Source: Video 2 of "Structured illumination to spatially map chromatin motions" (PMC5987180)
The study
The authors use a diffractive optical element to split a 405-nm laser into a 7 × 7 array of small beams, which switch on a photoactivatable fluorescent histone at many places in a cell nucleus at once. They then follow the spots to measure chromatin motion.

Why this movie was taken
It is a representative time-lapse of a live human osteosarcoma (U2OS) cell stably expressing histone H2A fused to photoactivatable GFP; a fixed cell was filmed identically for comparison (Video 1), and this file could be that one if the order differs. No drug is mentioned for this cell. Grey level is epifluorescence from photoactivated GFP-H2A. Images were registered to remove whole-nucleus translation and rotation. Recordings were 200 frames over about 1 min (3.16 frames per s) at 37°C for live cells; this file has 185 frames. No clock or scale bar; the array is designed with spots 1.70 µm apart.

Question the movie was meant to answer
How do the position, shape and brightness of the individual chromatin spots behave over about a minute?

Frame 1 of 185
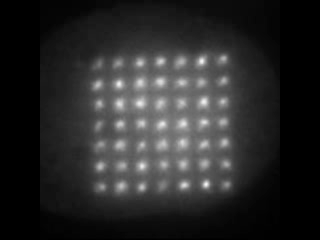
The nucleus of this human osteosarcoma cell, probably in interphase, holds its DNA wrapped on nucleosomes, and a share of their H2A carries photoactivatable GFP. The 405-nm array has switched that GFP on at 49 sites, so each spot marks a small neighbourhood of many nucleosomes, not a single locus. In other work, most core H2A stays bound for much longer than a minute, so a spot should travel with its chromatin. In living nuclei chromatin jiggles through thermal motion and ATP-dependent activity, yet the linked fibre and crowded surroundings confine it. The experiment asks how far each patch shifts, deforms or fades over about a minute, with whole-nucleus motion already removed.

At the start, all 49 patches are distinct and the lattice is nearly regular, covering about 10 µm of a larger, faintly visible nucleus. The patches already differ: some are compact and bright, others elongated or lobed, and one in the last row is very dim. This probably reflects uneven chromatin density, with the dim site perhaps in a chromatin-poor region such as a nucleolus, though uneven beam intensity could contribute. The haze between patches is probably mostly out-of-focus activated histone, plus some unbound H2A. One frame cannot show motion, or tell a live cell from the fixed control.

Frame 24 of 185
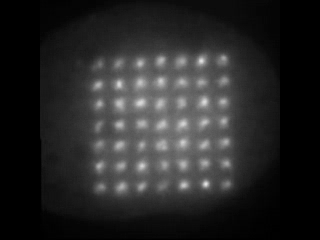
Over about 7 seconds the chromatin rearranges within each patch while the patches themselves barely travel. Near the middle of the array, one broad patch progressively resolves into several lobes, and another, two rows above it, loses its bright centre and becomes blockier. Elsewhere a wide patch becomes taller, yet the compact, bright patch in the last row keeps its form. Neighbours change differently, so focus drift or leftover nuclear motion is probably not the main cause here. Nucleosome clusters within a patch are probably shifting relative to one another, by thermal and perhaps ATP-driven motion, while fibre connections and crowding restrain the whole.

All 49 patches stay near their lattice sites, with centre shifts typically of 0.03 µm and at most about 0.09 µm. In the companion cell filmed the same way, the shifts are about four times smaller and the shapes nearly frozen, so this is very probably the live cell and the other the fixed control. Peaks soften by about 12% above the haze, against 7% in that control, so bleaching probably accounts for more than half of the loss and spreading or movement out of focus for the rest. The dim site stays dim, so histone has not visibly refilled it.

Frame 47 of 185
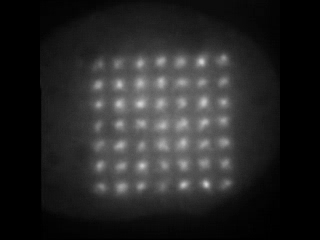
Chromatin keeps remodelling inside its patches over another 7 seconds or so, and no patch leaves its site. The broad patch near the middle of the array, which had split into lobes, blurs back into one wedge with a tail on one side, so its earlier splitting was not the start of fragmentation. Its nucleosome clusters probably shift around one another, some moving slightly in depth, while the fibre holds them together. In the next row up, the central patch changes from a slanted oval to a broader form, and its neighbour's bright peak flattens. The compact last-row patch, steady until now, stretches slightly and obliquely from about the middle of the interval, so it is stiffer than its neighbours but not rigid.

Centres move only about 0.03 µm over the interval, and none more than 0.08 µm, as expected for constrained motion. Several peaks dim unequally; in the fixed control the patches bleach almost evenly, so local spreading or movement out of focus probably contributes here. The dim site has become fainter, with no sign of histone refilling it.

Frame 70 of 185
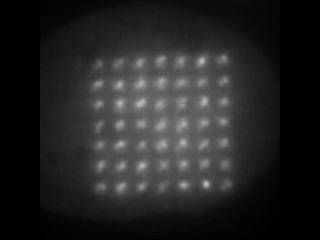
The chromatin stays confined: all 49 patches keep their sites after another 7 seconds or so, with centres moving 0.1 µm at most and typically 0.04 µm, while their shapes keep changing. Beside the array's midline, a compact bright patch gradually draws out obliquely, and two columns away in the same row another loses its peak and becomes notched. The formerly wedge-shaped patch loses its tail and takes on a slant. The compact last-row patch, slightly stretched at the last note, rounds up again, so its deformation was reversible.

The patches leaning along one diagonal increase from about 31 to 42 of the 49, and the mean tilt nearly doubles. Independent jiggling of nucleosome clusters would not favour one direction, so an array-wide cause now joins the local rearrangement: probably a small depth change with astigmatism, since few patches in the fixed control lean this way. Correlated chromatin motion is known in other living nuclei, but is a less direct explanation. The notched patch and other unshared changes still fit local rearrangement. Most peaks are dimmer, largely from bleaching, and the dim site shows only a faint oblique streak, with no clear refilling.

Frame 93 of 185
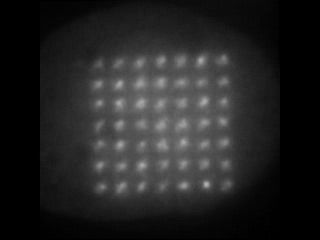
Chromatin keeps rearranging locally over about 7 more seconds, and some of the earlier deformations reverse. The notched patch fills in over about 5 seconds and stays a compact block, so its notch was not a lasting separation of nucleosome clusters. In the same row, the obliquely drawn-out bright patch shortens and broadens as its peak falls, while a patch two rows below, on the array's midline, becomes more clearly lobed. These opposite changes fit clusters regrouping within a tethered chromatin neighbourhood, probably with some movement in depth.

The shared diagonal lean persists: about 41 of the 49 patches still show it, and the mean tilt is only slightly weaker than its peak in the middle of the interval. So array-wide a small focus offset with astigmatism probably remains, with the individual changes added on top. All 49 patches hold their sites, shifting typically 0.03 µm, again supporting confinement. Peaks fade slightly and unevenly, probably through bleaching plus local motion; the compact last-row patch stays the brightest, and the dim site shows no clear refilling.

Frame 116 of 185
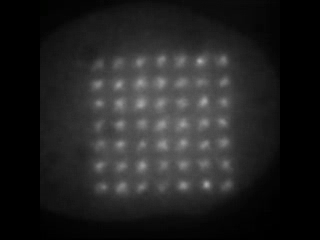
Chromatin continues to regroup inside its patches over about 7 more seconds, with no sign of patches migrating or merging. Across the array the shared diagonal lean relaxes, mostly in the first 4 to 5 seconds: leaning patches fall from about 41 to 31 of the 49, close to the number before the lean strengthened. Such a collective rise and fall is better explained by focus drifting and returning, with astigmatism, than by chromatin clusters turning together. The bright, elongated patch in the first row contracts to a small off-centre peak within about 3 seconds, and losing the shared lean probably explains part of that.

Other changes are not shared and still fit local motion, probably partly in depth, of clusters held by a connected fibre. The midline patch that had become lobed draws back into one peak with a flared base, so this separation of nucleosome clusters also proved temporary. The formerly notched patch, two rows up, loses its compact form and ends broader sideways. All 49 sites are kept. The dim site loses much of its remaining contrast, so any supply of activated histone from its neighbours is too small to see; this fits H2A remaining mostly bound.

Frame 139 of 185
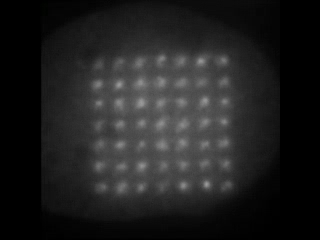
Chromatin patches tighten and spread individually over about 7 more seconds, while all 49 keep their sites. In the array's middle row, a broad patch just beside the midline contracts to a compact peak within about 2 to 3 seconds and stays narrow, while a patch on the midline's other side draws out obliquely, beginning in the first 2 to 3 seconds and continuing into the second half. Nucleosome clusters are probably drawing together at one site and moving apart at the other, or tilting in depth, within limits set by the connected fibre.

The small bright peak that formed in the first row stays compact and only dims, so that contraction has not been undone. The midline patch one row below the middle stays single but loses its peak and flattens. The newly tilted patch shares the earlier diagonal, so astigmatism may still shape it, though its neighbour's contraction is not explained that way. Overall fading is modest and fits bleaching; the compact last-row patch remains the brightest, and the dim site does not refill.

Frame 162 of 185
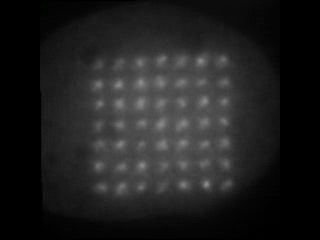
Chromatin patches continue to deform without leaving their sites, and some earlier changes are undone over about 7 more seconds. In the middle row, the patch that had contracted to a compact peak beside the midline spreads sideways again within about 4 seconds, so its narrowing was not lasting condensation, while the tilted patch across the midline keeps its oblique form. In the row below, a notched patch closes into a slanted oval within a second or two and stays closed. Two rows above that, a sideways-spread patch narrows and gains a small tail in the second half. Nucleosome clusters are probably regrouping, or shifting in depth, at different rates within their tethered neighbourhoods.

The last patch of the bottom row also merges its lobes into a slant along the shared diagonal, so astigmatism may still shape some forms. Overall brightness falls little; the compact last-row patch persists, and the dim site shows a faint oblique streak but no clear refilling.

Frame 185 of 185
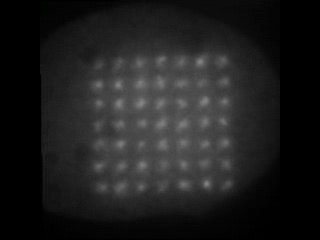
Chromatin ends the roughly one-minute recording still regrouping locally, with all 49 patches at their sites. In the second row, a patch beside the midline first tightens, then spreads sideways in the last 2 to 3 seconds, while its neighbour away from the midline fades more than most, probably by moving out of focus or dispersing as well as bleaching. In the row below, a patch on the midline's other side broadens within 1 to 2 seconds from a narrow, steep oval, stays broad, and slants only slightly at the end. One row below the middle, the slanted oval left by the closed notch keeps its shape and shrinks slightly.

Over the whole minute, nucleosome clusters seem to move within neighbourhoods that the connected fibre and crowding hold in place: shapes change within seconds, often reversibly, while centres end typically 0.06 µm from where they began. Their mean squared displacement keeps growing, but roughly as the square root of time, so the chromatin is constrained without reaching a fixed limit. The dim site never clearly refills, consistent with mostly bound H2A. Thermal and ATP-driven motion cannot be separated here, but motion and shape changes far above those in the companion fixed control support this being the live cell.

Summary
In this human osteosarcoma nucleus, the 405-nm array activated GFP-H2A at 49 sites, each labelling a neighbourhood of many nucleosomes. Core H2A is thought to stay mostly bound for longer than a minute (its partner H2B recovers only 37% in 90 minutes after bleaching [PMC3049323]), so each patch should report its chromatin's movement. From 0 to about 58 s, all 49 patches kept their lattice sites; centres shifted typically 0.03 µm over 7 s and 0.06 µm over the minute. Inside them, nucleosome clusters seemed to regroup within seconds. A patch near the middle lobed by 7 s and re-merged by 15 s; a compact last-row patch stretched slightly by 15 s and was round again by 22 s; a middle-row patch tightened by 39 s and spread by 47 s. Peaks lost about 59% of their height above the haze, against 45% in the companion cell. Thermal and ATP-driven forces probably move the clusters, while fibre connections and crowding hold them in place. The companion movie's patches barely move or deform, so that is very probably the fixed cell and this the live one.

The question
The movie answers largely. Position is clearest: frames 1 and 185 show the same 49 patches at their sites, with no merging or migration. Centre motion is about four times that of the fixed cell over 7 s, and its mean squared displacement grows roughly as time to the power 0.56 up to half a minute, with no plateau: constrained, subdiffusive motion, as single-nucleosome imaging also finds [PMC5072619]. Neighbours tend to shift together (correlation about 0.2 over 15 s, absent in the fixed cell), but much of this is array-wide stretch or rotation, which imperfect registration could leave. Shape changes continually and individually, often reversibly; frames 1, 24 and 47 show lobing and re-merging, and frames 116, 139 and 162 show tightening and spreading. A shared diagonal lean rises from about 15 to 22 s and relaxes by about 33 s, which suggests that focus and astigmatism affect some shapes. Brightness falls across the array (frames 1, 93 and 185), mostly by bleaching; the excess and unevenness over the fixed cell probably reflect spreading or movement out of focus, which cannot be separated.

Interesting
1. Peaks fade more than the haze between patches in both cells, so this alone does not show histone leaving. But the haze falls equally (about 30%), while live peaks lose more, and less evenly. Some activated chromatin may spread or leave focus, or some histone unbind. Low confidence in which, from one cell each. Test: repeat with focus locked and integrate patches through depth.

2. One compact last-row patch is the brightest, the smallest and the least changeable in shape, and among the least mobile, although it fades at an ordinary rate. It may mark dense, constrained chromatin. Its steadiness is clear; the cause is a guess, and across the array mobility does not clearly follow patch size or brightness. Test: co-image DNA density or a heterochromatin marker such as HP1, and compare patch fluctuations.

3. The dim last-row site never clearly refills, and a slim first-column patch in the middle row borders a dark pocket throughout. Both may lie by chromatin-poor compartments such as nucleoli, whose edges could shape patches and restrict their motion. Moderate confidence in chromatin-poor surroundings, low in nucleoli. Test: label nucleoli, then map patch mobility against distance from them.

